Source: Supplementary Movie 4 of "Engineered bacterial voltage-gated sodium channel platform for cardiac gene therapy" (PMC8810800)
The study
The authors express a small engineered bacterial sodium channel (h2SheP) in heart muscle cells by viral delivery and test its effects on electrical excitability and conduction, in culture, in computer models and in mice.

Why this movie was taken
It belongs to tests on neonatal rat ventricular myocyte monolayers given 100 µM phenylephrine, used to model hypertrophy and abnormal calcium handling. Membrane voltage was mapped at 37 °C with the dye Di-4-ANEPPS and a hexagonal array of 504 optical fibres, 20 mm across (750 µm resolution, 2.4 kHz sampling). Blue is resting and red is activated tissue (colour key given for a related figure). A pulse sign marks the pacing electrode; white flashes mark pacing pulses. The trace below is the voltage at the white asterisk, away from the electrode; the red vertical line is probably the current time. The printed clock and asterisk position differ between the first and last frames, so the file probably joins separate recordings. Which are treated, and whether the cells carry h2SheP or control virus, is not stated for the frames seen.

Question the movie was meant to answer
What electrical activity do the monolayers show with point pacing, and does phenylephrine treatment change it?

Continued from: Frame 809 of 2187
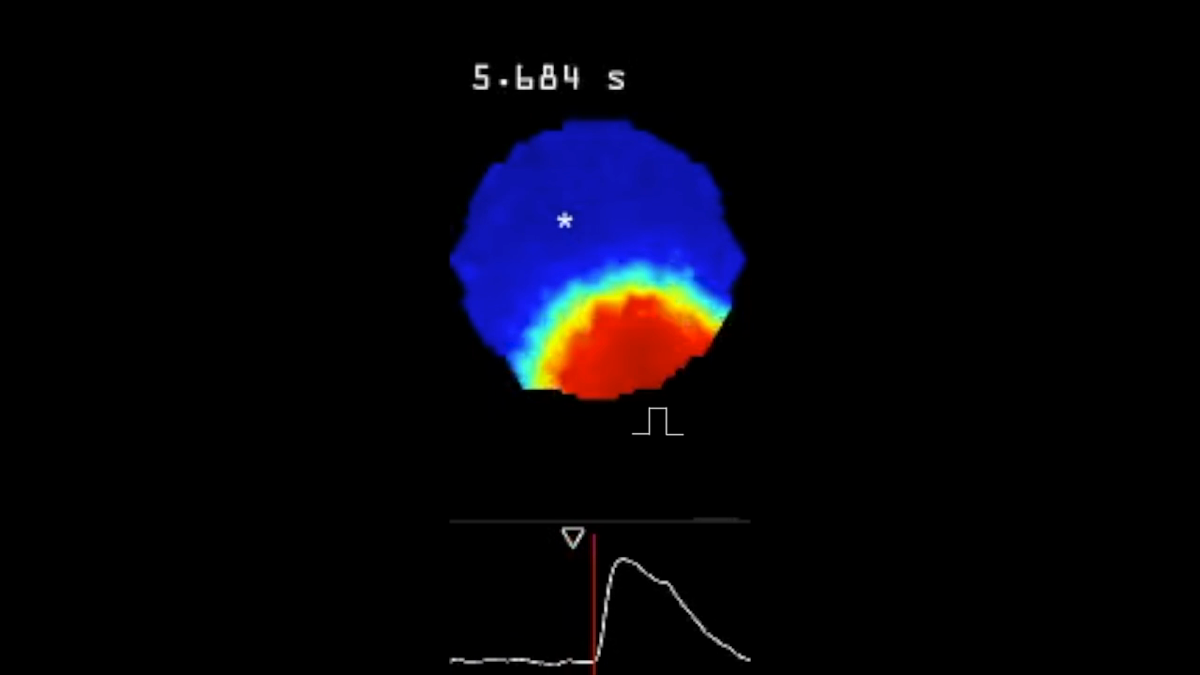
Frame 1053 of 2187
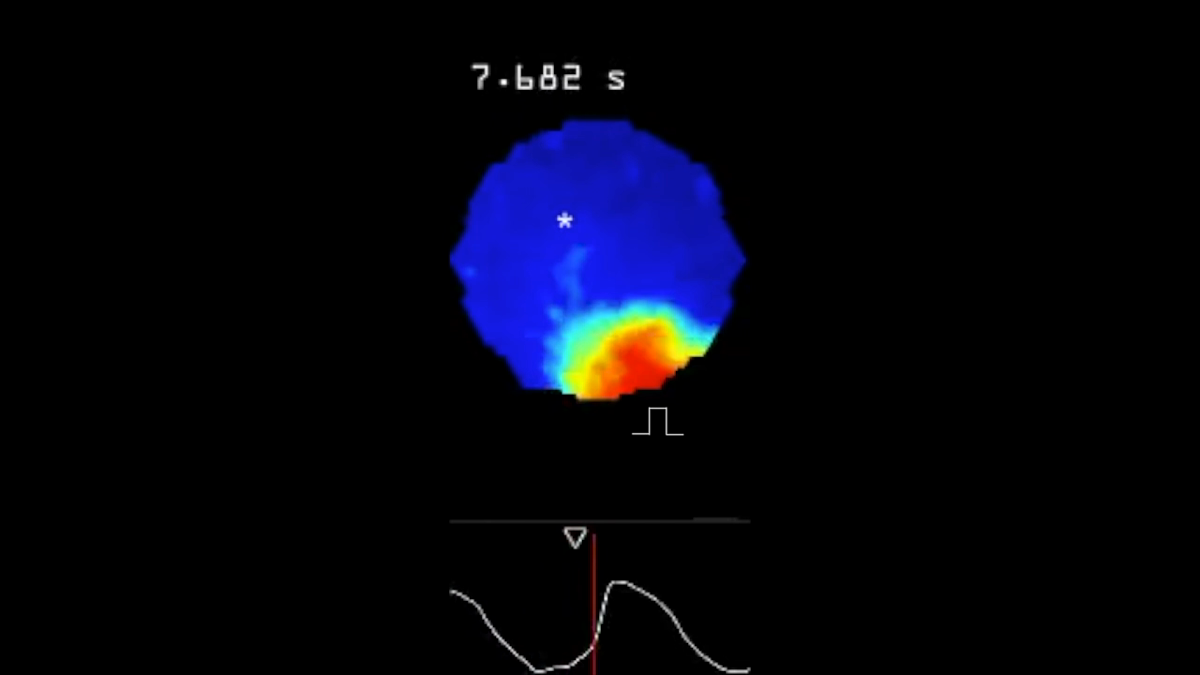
The phenylephrine-treated myocyte sheet now fires between stimuli, so the ectopic activity has begun. The first extra beat starts about 18 mm from the electrode: at 6.274 s a small group of cells at the opposite margin depolarizes while the rest of the sheet is quiet, and its wave travels back toward the electrode at 22–24 cm/s. By 6.339 s only cells at the electrode side have yet to fire, and recovery then starts at the far margin. The pulse at 6.65 s still captures.

The origin then moves. At 7.060 s a patch about 9 mm across around and beyond the recording site is active with a complete ring of resting cells, and near 7.38 s the next beat spreads from one flank. The sheet rests fully before each, so an interior focus explains the 7.060 s beat better than a circuit. Triggered activity or automaticity is likelier; the upward ramp at the site could reflect leaked calcium driving the sodium–calcium exchanger. Successive upstrokes shorten from about 400 to 300 ms apart.

At 7.682 s a pulse launches a front, but the site, over 7 mm ahead, was already ramping and fires about 10 ms later, too soon for that front alone. A faint depolarized strip between them suggests a second, ectopic source joining the paced beat.

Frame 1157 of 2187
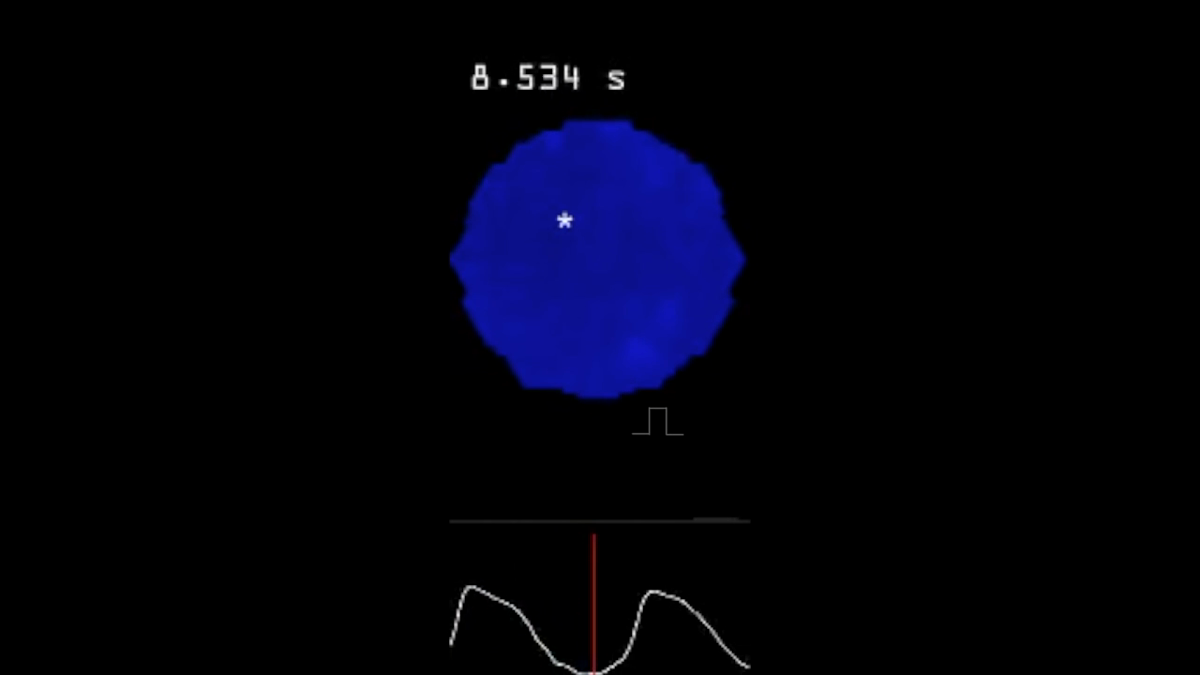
The phenylephrine-treated myocyte sheet now drives itself: after the 7.65 s pulse, upstrokes reach the recording site near 8.00, 8.31 and 8.60 s with no pulse marker. These beats come every 0.3 s, over three times the pacing rate. No marker appears where the 8.65 s pulse was due, so pacing has probably stopped.

At 7.715 s far more of the sheet has fired than the paced front alone could reach in 33 ms, which supports a second source on the side of the faint strip. At 7.977 s an isolated patch there depolarizes about 9 mm from the electrode and some 3 mm inside the nearest margin, while its surroundings rest; by 8.108 s that region recovers first, as expected if it fired first. The next beat spreads from a broad band along the near margin, so its origin has widened or shifted.

Full rest between these beats further argues against re-entry. Calcium-driven triggered activity is a likely cause, each beat perhaps loading cells for the next, but automaticity remains possible. Fronts now advance at only about 15–17 cm/s, against 25 cm/s when paced, and upstroke peaks are slightly lower, perhaps because sodium channels recover incompletely at this rate.

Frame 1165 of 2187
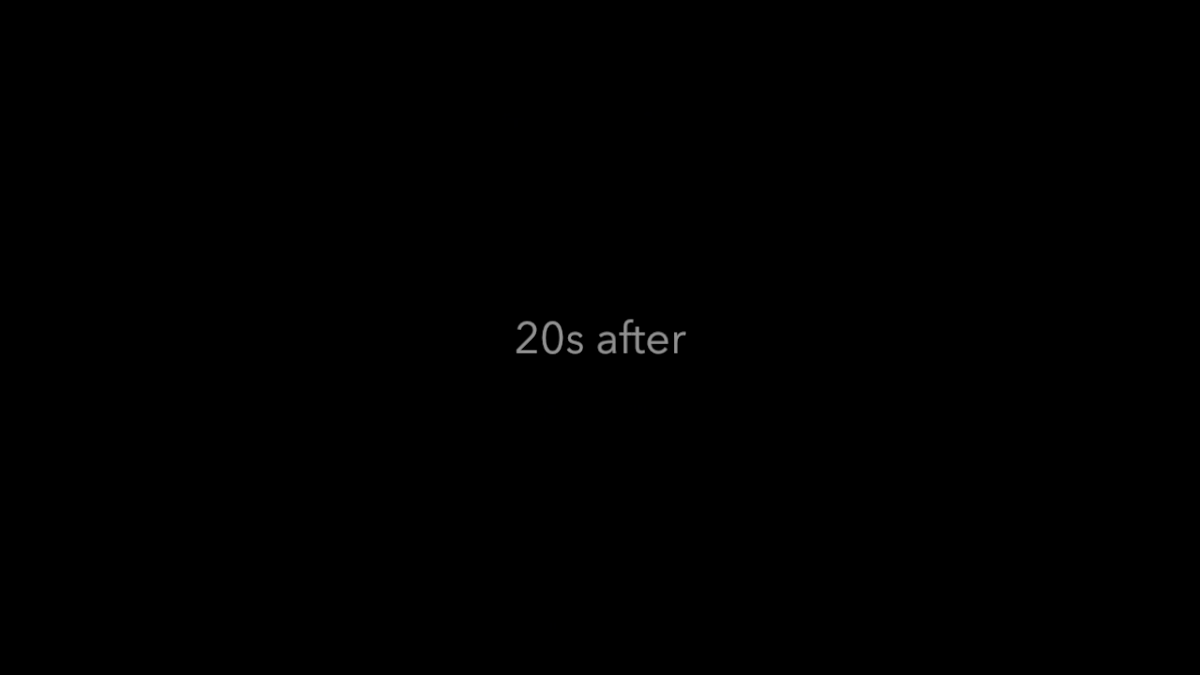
No membrane signal is shown at this moment; the title card jumps to "20s after", so what the myocytes did in between is unseen. The phenylephrine-treated sheet was still driving itself when the last recording ended. It was almost entirely at rest at 8.534 s, but the trace turned upward straight away into another unpaced action potential, then fell back close to baseline. The ectopic run had therefore not visibly ended.

The card does not say what the 20 s is counted from, probably the end of pacing or of that recording. The gap can show whether the rapid firing lasts without stimulation. If calcium overload drives it, the sodium–calcium exchanger and the store and membrane calcium pumps could gradually lower the load. Sodium gained during rapid firing could also stimulate the sodium–potassium pump, whose outward current opposes depolarization. A return to quiet would fit the "transient" in the title, but would not identify which mechanism stopped it.

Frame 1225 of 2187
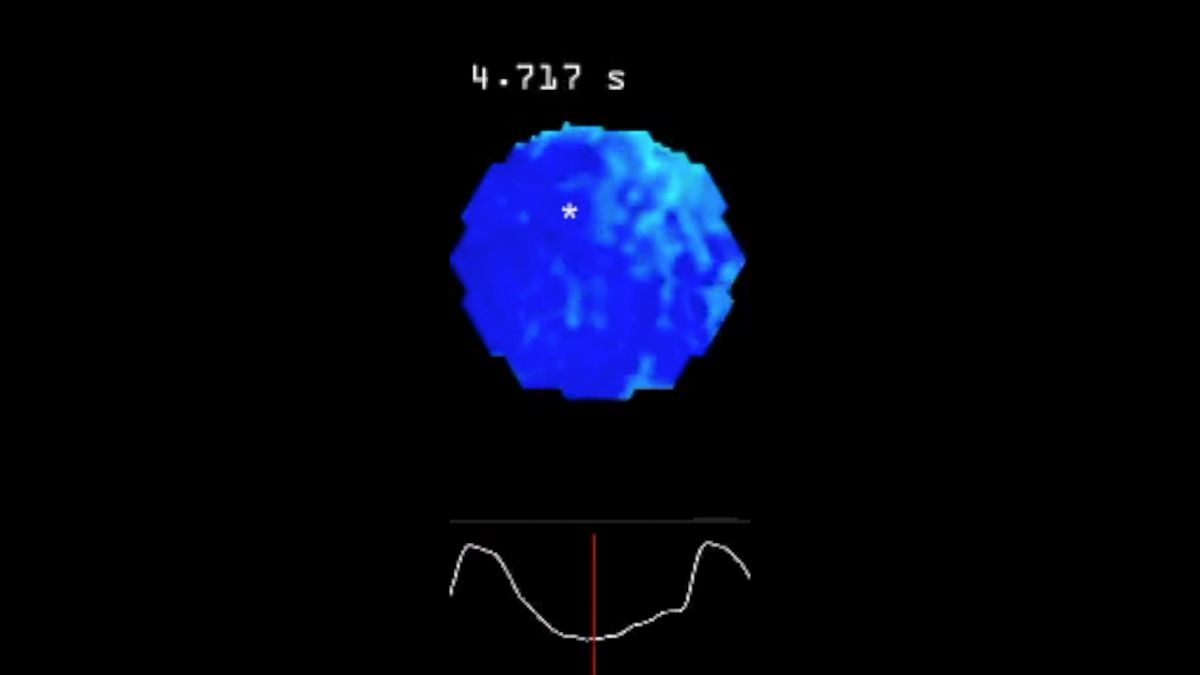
The phenylephrine-treated myocyte sheet is still driving itself after the gap, so the earlier possibility of a return to quiet has not been met yet. The recording site completes one action potential, reaches its most negative point near 4.717 s and fires again without a pulse marker or electrode mark. If the trace keeps its earlier scale, these beats are roughly 0.35–0.4 s apart, slightly slower than the last 0.3 s beats.

The recording site has no stable rest: the membrane climbs gradually through nearly a third of its total amplitude, then breaks into a steep upstroke. Calcium leaving through the exchanger or pacemaker-like currents could produce this ramp, with sodium current probably supplying the upstroke, though motion may distort its shape.

Cells along one flank remain partly depolarized while most of the sheet rests. They are probably late to recover from the last wave, but an early ramp is possible. This uneven recovery makes the case against re-entry weaker here than at the earlier, almost fully resting moments.

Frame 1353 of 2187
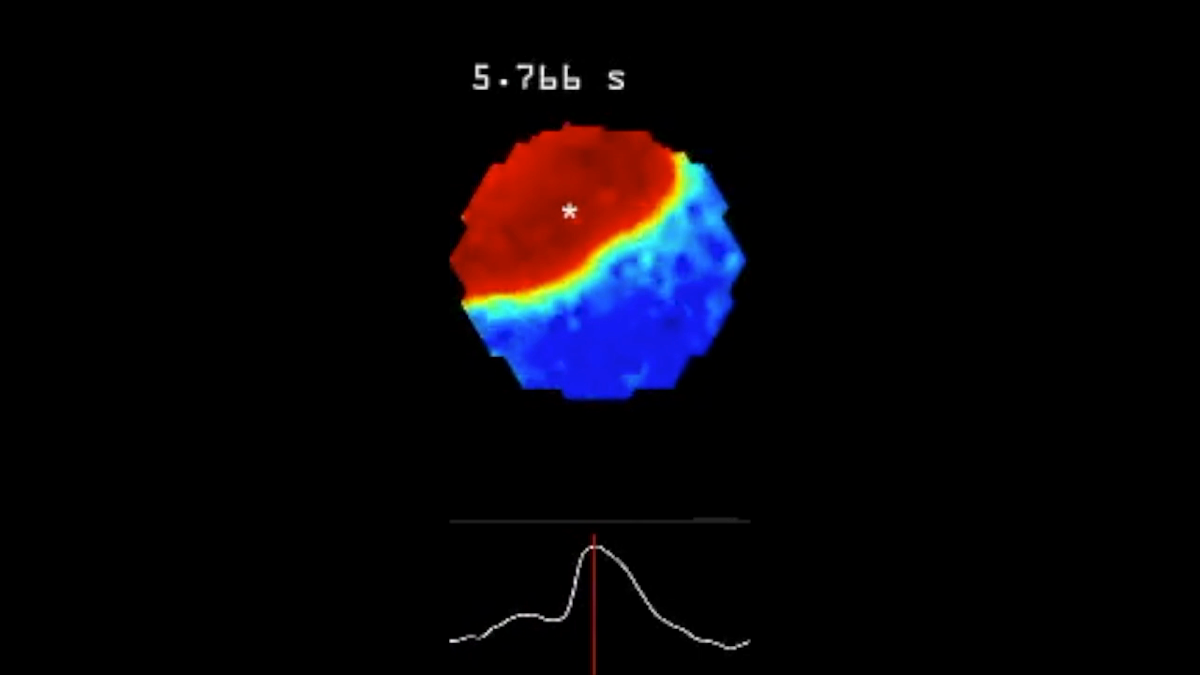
The phenylephrine-treated myocyte sheet keeps driving itself but slows slightly: upstrokes reach the recording site near 4.87, 5.27 and 5.72 s, with no pacing mark. Its origin shifts. At 4.881 s a large patch around that site and a separate spot on one flank are active, after a broad weak depolarization around the site; at 5.274 s the next wave has started on that flank and is joining a partly depolarized band across the middle; at 5.700 s the last one starts as a small group of cells at the margin beyond that flank.

The final ramp, spread over about half the sheet, peaks near 5.64 s and dips before the upstroke. This looks like a delayed afterdepolarization that failed to reach threshold locally until an arriving wave fired the cells. It favours triggered activity, probably calcium-driven, over steady automaticity.

The sheet rests almost completely near 5.1 and 5.5 s, restoring the case against re-entry that I had called weaker. All three waves advance at only about 9–11 cm/s along much of the front, well below the paced 25 cm/s, perhaps because the preceding weak depolarization keeps sodium channels inactivated.

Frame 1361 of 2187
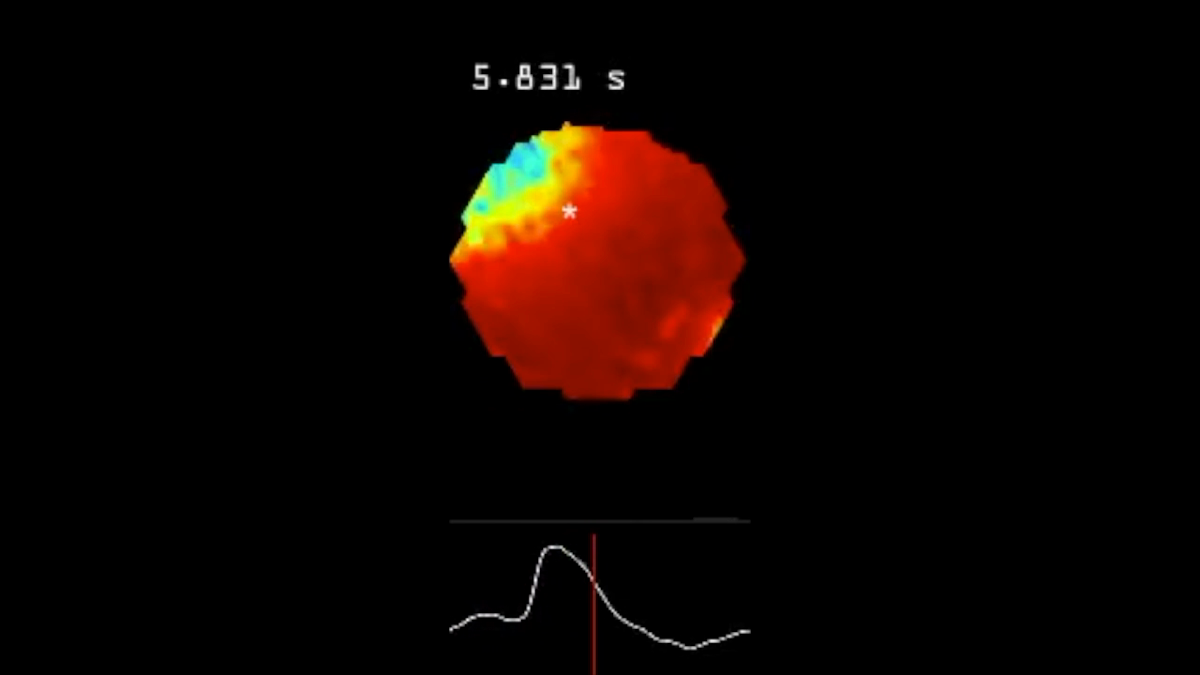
The phenylephrine-treated myocyte sheet carries this unpaced wave to its far edge and begins recovering at the opposite margin, where the wave was seen to start, since cells that fire first should repolarize first.

Conduction speeds up. The front advances 4–6 mm by 5.799 s, about 13–18 cm/s, after moving at about 10 cm/s through the half of the sheet that had just ramped. Cells farther on were more fully at rest, which probably left more sodium channels available. The front bends inward as its sides run ahead, perhaps through local coupling or alignment, and converging current could then speed its final advance.

By 5.831 s practically every cell is depolarized except the recovering margin and a spot at the far edge, probably among the last to fire. The wave therefore runs out of excitable tissue, which again argues against re-entry. Yet the recording site begins another ramp near 5.99 s, so the drive toward a further beat persists.

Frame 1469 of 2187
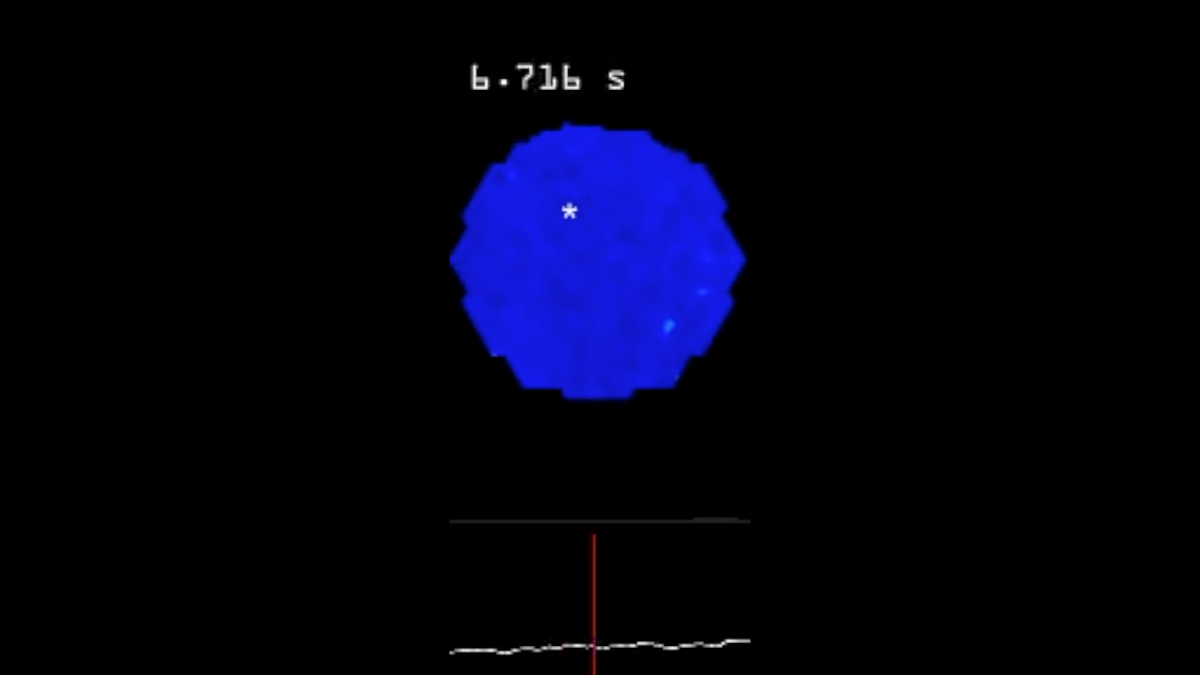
The phenylephrine-treated myocyte sheet stops driving itself, which finally matches the "transient" in the title. Its last action potential clears by 5.962 s apart from faint late-recovering areas on the far side. The ramp I took as drive toward another beat then fails: around 6.126 s, cells across roughly the half-sheet that recovered first depolarize weakly, then sink back by 6.290 s without launching a wave.

At the recording site this hump is only about a fifth of the action potential's height, smaller than the 5.64 s ramp. It looks like a subthreshold delayed afterdepolarization, probably from waning calcium release and exchanger current too small to open enough sodium channels. Contraction may contribute.

No beat follows, and the trace stays nearly flat to about 6.97 s, over 1.2 s after the last upstroke. This favours triggered activity, in which each beat primes the next, over a steady pacemaker. The slight final rise may be drift, and later resumption remains possible.

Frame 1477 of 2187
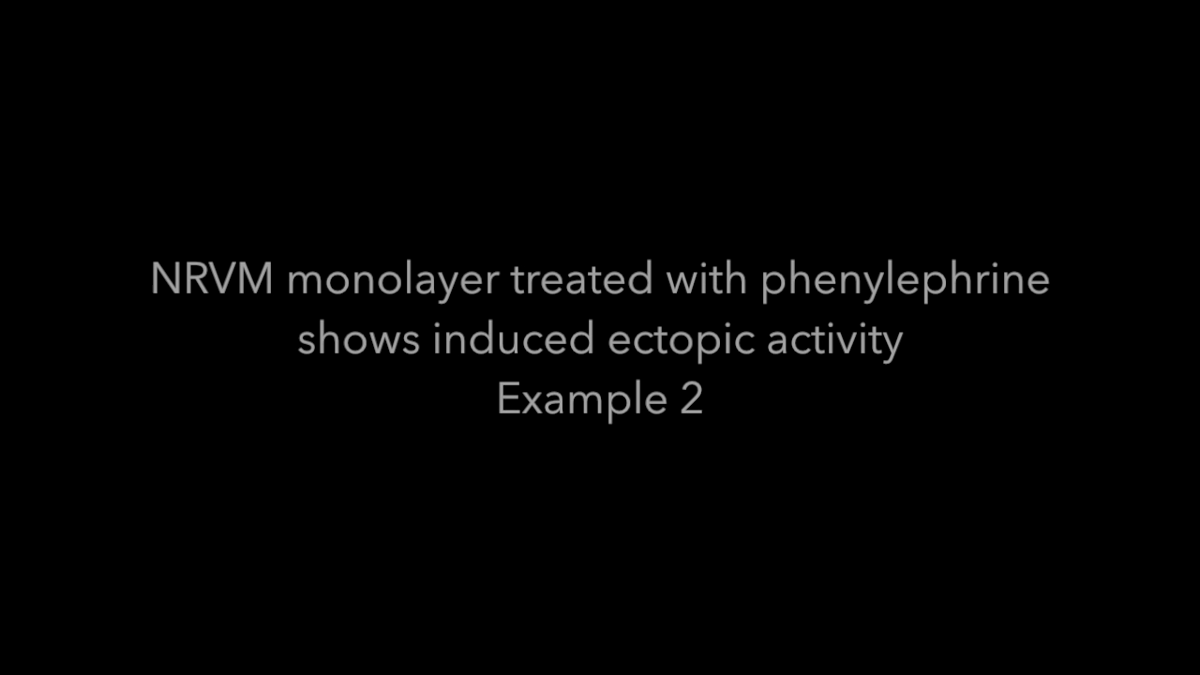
The phenylephrine-treated myocyte sheet was still at rest when its recording ended at 6.716 s, so its self-driven run had stopped for at least the 1.2 s or so that the trace covers. Whether the slight late rise at the recording site was drift or the start of another depolarization cannot now be settled.

No membrane signal is shown at this moment. The card announces a second phenylephrine example, again with "induced ectopic activity" but without "transient". The omission hints that the next run may last longer, though it may only be looser wording. "Example 2" probably means another sheet, and h2SheP is again not mentioned.

A second case can test whether the response repeats. If calcium-driven triggered activity is responsible, resting ramps should build over successive paced beats before extra waves start from a focus; re-entry would instead keep some tissue depolarized throughout, as a wave circulates.

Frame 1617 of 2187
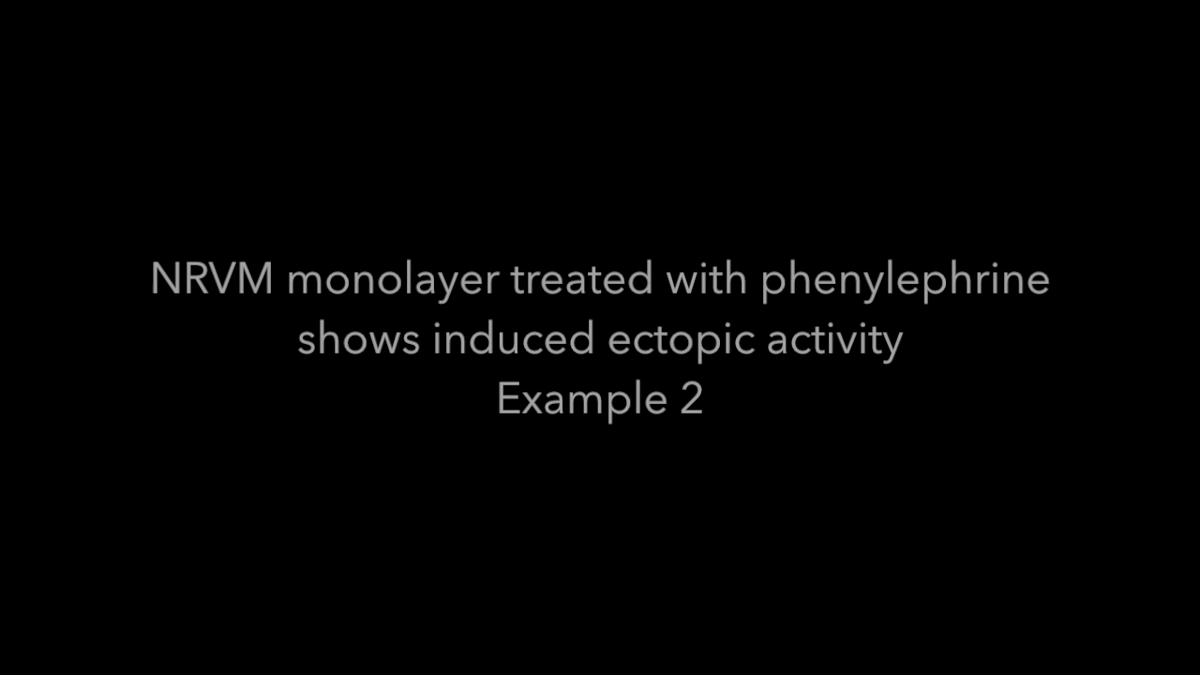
The second phenylephrine-treated myocyte sheet has not been shown yet: the title card stays up throughout, so there is no membrane signal and nothing new about whether the ectopic response repeats.

One part of my earlier test was too strict. Re-entry would keep some tissue depolarized at every moment only if the whole circuit lay inside the 20 mm mapped field. A circuit partly beyond the edge could leave the visible cells briefly at rest, then send in a wave from the margin. An origin well inside the field, surrounded by resting cells, would therefore be stronger evidence for a focus than a quiet map alone. The patch that fired at 7.060 s in the first treated sheet, clear of every margin, fits that pattern, whereas its first extra beat from the far margin and its later beats from a flank are less certain.

